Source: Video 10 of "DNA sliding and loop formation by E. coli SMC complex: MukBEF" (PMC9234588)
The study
The author uses single-molecule TIRF microscopy with purified proteins, no cells, to study how MukB, its partners MukE and MukF, and ATP act on DNA.

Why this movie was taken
It tests MukB EQ, an ATPase mutant that can bind but cannot hydrolyse ATP. Lambda DNA (48.5 kbp) is tethered by both ends to a PEG-coated coverslip. In the methods, 10 nM Cy5-labelled MukB EQ, MukE, MukF and 1 mM ATP-Mg2+ are introduced, then MukE, MukF and ATP-Mg2+ flow in perpendicularly; the text gives 150 mM NaCl and about 1 pN applied force for this movie. Single overlay panel: green should be DNA (Sytox orange), red MukB EQ (Cy5). A clock reading about 49.9 s is printed in the last frame (151 frames, so perhaps 0.33 s apart). The white scale bar is unlabelled here; related figures use 2 µm.

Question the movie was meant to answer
How does the labelled mutant protein behave relative to the tethered DNA under flow, and what shape does the DNA take?

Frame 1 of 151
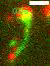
A single 48.5-kbp lambda DNA, tethered by both ends, is the substrate for MukBEF, the SMC complex that helps organise the E. coli chromosome. MukB dimerises through a hinge at the end of long coiled-coil arms, and its ATPase heads are bridged by the kleisin MukF, which recruits MukE. ATP binding brings the heads together and hydrolysis lets them part, a cycle thought to drive loading, release and DNA loop enlargement. The EQ mutant binds ATP but cannot hydrolyse it, so the experiment asks what DNA binding and reshaping remain possible when the cycle is stalled, with side flow to reveal any loop.

At time zero, the DNA runs as a continuous strand that bends toward one end, so it is not pulled straight. Sytox signal is densest at the opposite end, where it overlaps Cy5-MukB EQ: protein and extra DNA are gathered there, perhaps as a protein-held cluster, although slack DNA near the tether could look similar. Most of the strand between the ends carries little MukB signal. Another MukB EQ focus lies just beyond the bent end, and others sit away from the DNA, probably stuck to the surface, so overlap alone does not prove binding. No distinct loop is resolved yet.

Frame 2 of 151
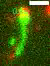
The tethered DNA is moving as a flexible polymer. Within about a third of a second its middle swings sideways by a few tenths of a micrometre (if the bar is 2 µm) and the bend flattens, while the end opposite the cluster barely moves, as expected of a held tether. Thermal motion or the side flow could do this, and one step cannot tell them apart, so there is no need to invoke MukB activity. On the same scale the strand spans only about 5 µm, against roughly 16 µm of contour in lambda DNA, so much of it must be slack or gathered up.

MukB EQ still overlaps the dense DNA end, which also shifts slightly sideways but does not come apart. The MukB EQ focus beyond the other end is dimmer, and Cy5 flicker could explain that as well as dissociation. The strand remains a single path, with no resolved loop.

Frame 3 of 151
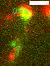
The DNA has probably not moved or broken: the light exciting its dye has weakened for this exposure. Within about a third of a second, Sytox signal drops on the strand, on the separate Sytox spot and in the background, while Cy5 signal rises on the background and on the off-DNA MukB EQ focus. That opposite change points to alternating excitation caught unevenly by the camera. The thin strand, dimmest per unit length, sinks almost out of view first, leaving a faint trace near the far tether. Nothing here shows MukB EQ reeling DNA in.

The dense end stays visible because it is far brighter, and possibly because some Cy5 light leaks into the DNA channel there. MukB EQ and DNA stay together at that end, which shifts sideways by a few tenths of a micrometre. Its brighter Cy5 need not mean new binding, since the off-DNA focus brightens too. The focus beyond the far tether is bright again, so its earlier dimming was probably weaker Cy5 excitation rather than dissociation.

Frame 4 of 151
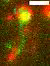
The DNA between the tethers is still continuous: a faint, gently bowed Sytox-stained strand can be followed from the dense end to near the other tether. It is still weakly lit, as the separate Sytox spot is also dimmer than before while Cy5 signal is strong, so its faintness again reflects excitation. A severed strand would have recoiled; this one keeps its path and its far end.

The dense DNA cluster shifts roughly a quarter of a micrometre (if the bar is 2 µm), and its strongest MukB EQ overlap moves with it, as expected of protein riding on DNA. Such a small step is within the wobble already seen and is not evidence of compaction. Cy5 signal seems to extend past the cluster's outer side, but this need not be a separate protein pool: the off-DNA MukB EQ focus casts a weak second image in the DNA channel, displaced by a few tenths of a micrometre the other way, so the two channels are probably misaligned. MukB EQ persists near the far tether, and no loop is resolved.

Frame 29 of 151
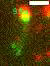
MukB EQ stays associated with the dense DNA about 8 s later, while the DNA neither shortens nor forms a resolved loop. The strand was continuous and gently bowed moments before this frame, with its far end where it was, so a stable association has not become progressive compaction. This fits protein held on DNA without ATP hydrolysis, but MukB stuck to the surface nearby could persist just as well.

The dense DNA may not be the tethered end itself. In the best-excited exposures at about 2 and 8 s, Sytox signal hooks a short way past it, back across the strand's line, so a second, shorter arm probably leads to the other tether.

The MukB EQ focus near the far tether vanishes between about 7.3 and 8.3 s and stays dark even when Cy5 is strongly excited, so it bleached or detached. Another focus has appeared away from the DNA, most likely a molecule landing on the surface. Sytox and Cy5 continue to brighten in opposition, so momentary fading of the strand says nothing about DNA motion.

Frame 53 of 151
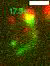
The tethered DNA has opened into a broad U under what is probably the side flow, and MukB EQ travels with it. Between about 12 and 16 s the middle of the strand swings sideways by roughly 1 µm (if the bar is 2 µm) and then keeps that bow while the far tether stays put, so this is sustained drag on slack DNA rather than thermal wobble.

The dense DNA and its MukB EQ shift about 0.4 µm the same way, while an off-DNA MukB EQ focus and the separate Sytox spot show no matching shift. That argues against protein stuck to the glass and favours MukB EQ bound to DNA without ATP hydrolysis.

Well-excited exposures show Sytox-stained DNA continuing past the cluster for about 1 µm to a second end, so the cluster sits along the DNA, close to one tether. The U is a single strand bent between its tethers, not a protein-made loop.

At about 10 s a bright MukB EQ focus sat on or beside the bare strand in one exposure only, probably a brief encounter with the DNA or a molecule drifting past. It did not bend or shorten the strand.

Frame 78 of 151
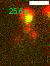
One extra MukB EQ focus has settled at the outer bend of the bowed DNA, while the DNA keeps its shape. It came up at about 17-18 s and has held for some 8 s within about 0.3 µm of the strand (if the bar is 2 µm), so it is probably bound there, though surface sticking beside the strand is possible. It could have come from solution or from the cluster; no transfer is visible.

Two other foci are not new binding. The one just inside the bow and the fainter one farther in have been at the same places since the first seconds, before the bow opened. The strand swung about 1 µm away and neither followed, so both are probably stuck to the glass.

The dense DNA still carries MukB EQ and has not moved appreciably. Just before this frame, the Sytox-stained strand ran from the far tether around the bow to the cluster and on to a second end about 1 µm beyond, so both arms of the U are in place. Over 8 s the bound mutant has not visibly shortened the span, fitting retention without hydrolysis-driven compaction, though a small loop within the cluster would be unresolved.

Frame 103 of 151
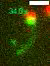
MukB EQ remains with the dense DNA cluster at about 34 s, and the DNA is still bowed rather than drawn in. The cluster and its Cy5 signal wander together by up to roughly half a micrometre between neighbouring exposures (if the bar is 2 µm), while the off-DNA focus hardly moves. Protein bound to mobile DNA explains this better than protein stuck to glass. The Cy5 peak lies about 0.4 µm to one side of the Sytox peak, as it has since the start, and the stationary off-DNA focus shows a similar displacement between its own images in the two channels. Channel misalignment therefore probably accounts for the offset, and the two molecules may lie at the same place.

The focus at the strand's outer bend was lost at about 27-28 s, after roughly 10 s. It stayed absent in later exposures with strong Cy5 excitation, so it was released or bleached. The one inside the bow reappears in place, off the strand, as a surface-bound focus should.

The far tether holds and the span has not shortened. Between about 30 and 33 s, well-excited exposures again show DNA running past the cluster to the second end, partly behind the clock, so the U reading stands.

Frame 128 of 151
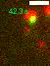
MukB EQ is still held at the dense DNA cluster at about 42 s, and the DNA has not been drawn in. A third of a second earlier, when Sytox was well excited, the strand ran continuously along the same bow to the same far tether, so its dimness now is weak excitation, not loss. The cluster sits within its usual wander. Association without hydrolysis therefore seems to outlast 40 s without visibly shortening the span, although exchange of individual MukB molecules would not be seen.

The Cy5 peak keeps its offset of about 0.4-0.5 µm from the DNA peak (if the bar is 2 µm). Its size and direction have not changed, so it still fits channel misalignment and gives no reason to place protein on one side of the cluster.

That same earlier exposure shows DNA continuing beyond the cluster, behind and above the clock, to the second end, so the U has both arms. The focus inside the bow stays put off the strand. A new focus, first seen at about 36 s, lies roughly 1 µm outside the bend and stays fixed, so it is probably stuck to the surface. It is more than 1 µm from where the outer-bend focus had been, so it says nothing about whether that one was on DNA.

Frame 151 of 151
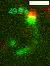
MukB EQ still rides with the dense DNA cluster at 49.9 s, so MukB that binds but cannot hydrolyse ATP probably stays on DNA for most of a minute, unless molecules exchange unseen within the cluster. In the last fraction of a second, cluster and protein shift together by about 0.3 µm toward the long arm (if the bar is 2 µm), while the far tether and separate Sytox spot stay put; protein stuck to glass would not follow. Their constant offset through this shift is what a fixed channel misalignment would give.

The strand remains continuous, though faint at mid-bend, and bowed by roughly 1 µm, as expected of slack DNA under side drag. Well-excited exposures in the last few seconds show its short arm too, running past the cluster to a second end beside the clock. The focus outside the bend disappeared at about 43 s without any change in the DNA, while the one inside the bow persisted.

The cluster was present from the start, so its formation was never seen, and small loops inside it would be unresolved. The movie shows retention without visible progressive compaction; pinning that on lost hydrolysis needs wild-type MukB for comparison.

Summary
MukB is an SMC dimer whose ATPase heads are bridged by MukF, which recruits MukE. The EQ mutant binds ATP but cannot hydrolyse it, so its cycle should stall after head engagement. At 0 s, MukB EQ already overlaps a dense DNA cluster from which a slack, curved strand runs to a tether. The strand's near-disappearance at about 0.7 s was an excitation lapse: Sytox and Cy5 brighten in opposition throughout. Between about 12 and 16 s the strand bowed roughly 1 µm sideways (if the bar is 2 µm), probably under side flow, and the cluster and its MukB EQ shifted about 0.4 µm the same way. The bow then lasted to the end. DNA continues past the cluster for about 1 µm to a second end, so the cluster sits along the DNA near one tether. Other MukB EQ foci came and went. One visited the strand for a single exposure at about 10 s and one held near the outer bend from about 17 to 27 s; most others were probably surface-bound. The strand did not shorten, and MukB EQ stayed with the cluster. These data fit retention without visible compaction, but they do not show how the cluster formed.

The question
The movie largely answers it. MukB EQ stays at the DNA cluster throughout and moves with it (frames 1, 53, 103, 151), while an off-DNA focus stays nearly fixed. This supports binding to DNA rather than to glass. No MukB EQ was seen translocating along the strand.

The DNA takes an uneven U shape, with a long bowed arm on one side of the cluster and a short arm on the other, clearest in well-excited exposures such as frames 44, 94, 127 and 146. The second end lies partly behind the clock but stays in one place, as a tether would. Slack and flow suffice to explain the bow; many DNAs in the wider-field MukB EQ movie (Video 12) are likewise bowed, mostly with their bends facing the same side. A protein-made loop is not shown: the cluster never opens into a side branch, as clusters do in Videos 11 and 13. Linking this to lost hydrolysis needs wild-type MukB under the same conditions.

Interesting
1. The MukB EQ peak sits about 0.4 µm to one side of the Sytox peak from start to end. The stationary off-DNA focus shows a similar displacement between channels, and in Video 13 the protein is offset the same way in the image, so this is probably misalignment rather than protein on one face of the cluster. Confidence is moderate; bead registration would settle it.

2. The long arm's visible path is about 10% longer after the bow opens (roughly 3.3 to 3.6 µm), and the cluster looks narrower late on. Flow may draw slack out past bound MukB EQ. Confidence is low: Sytox fades and the cluster saturates the display, which alone would narrow it, and slack moving in and out of focus could lengthen the arm. Flow steps with and without protein would test it.

3. The off-DNA focus fades from roughly 36 s onward, while cluster Cy5 remains. The cluster may hold more MukB EQ copies, or exchange them with solution. Confidence is low, because one focus is a weak bleaching control and the cluster often saturates the display; step counting and washout of free protein would separate these.

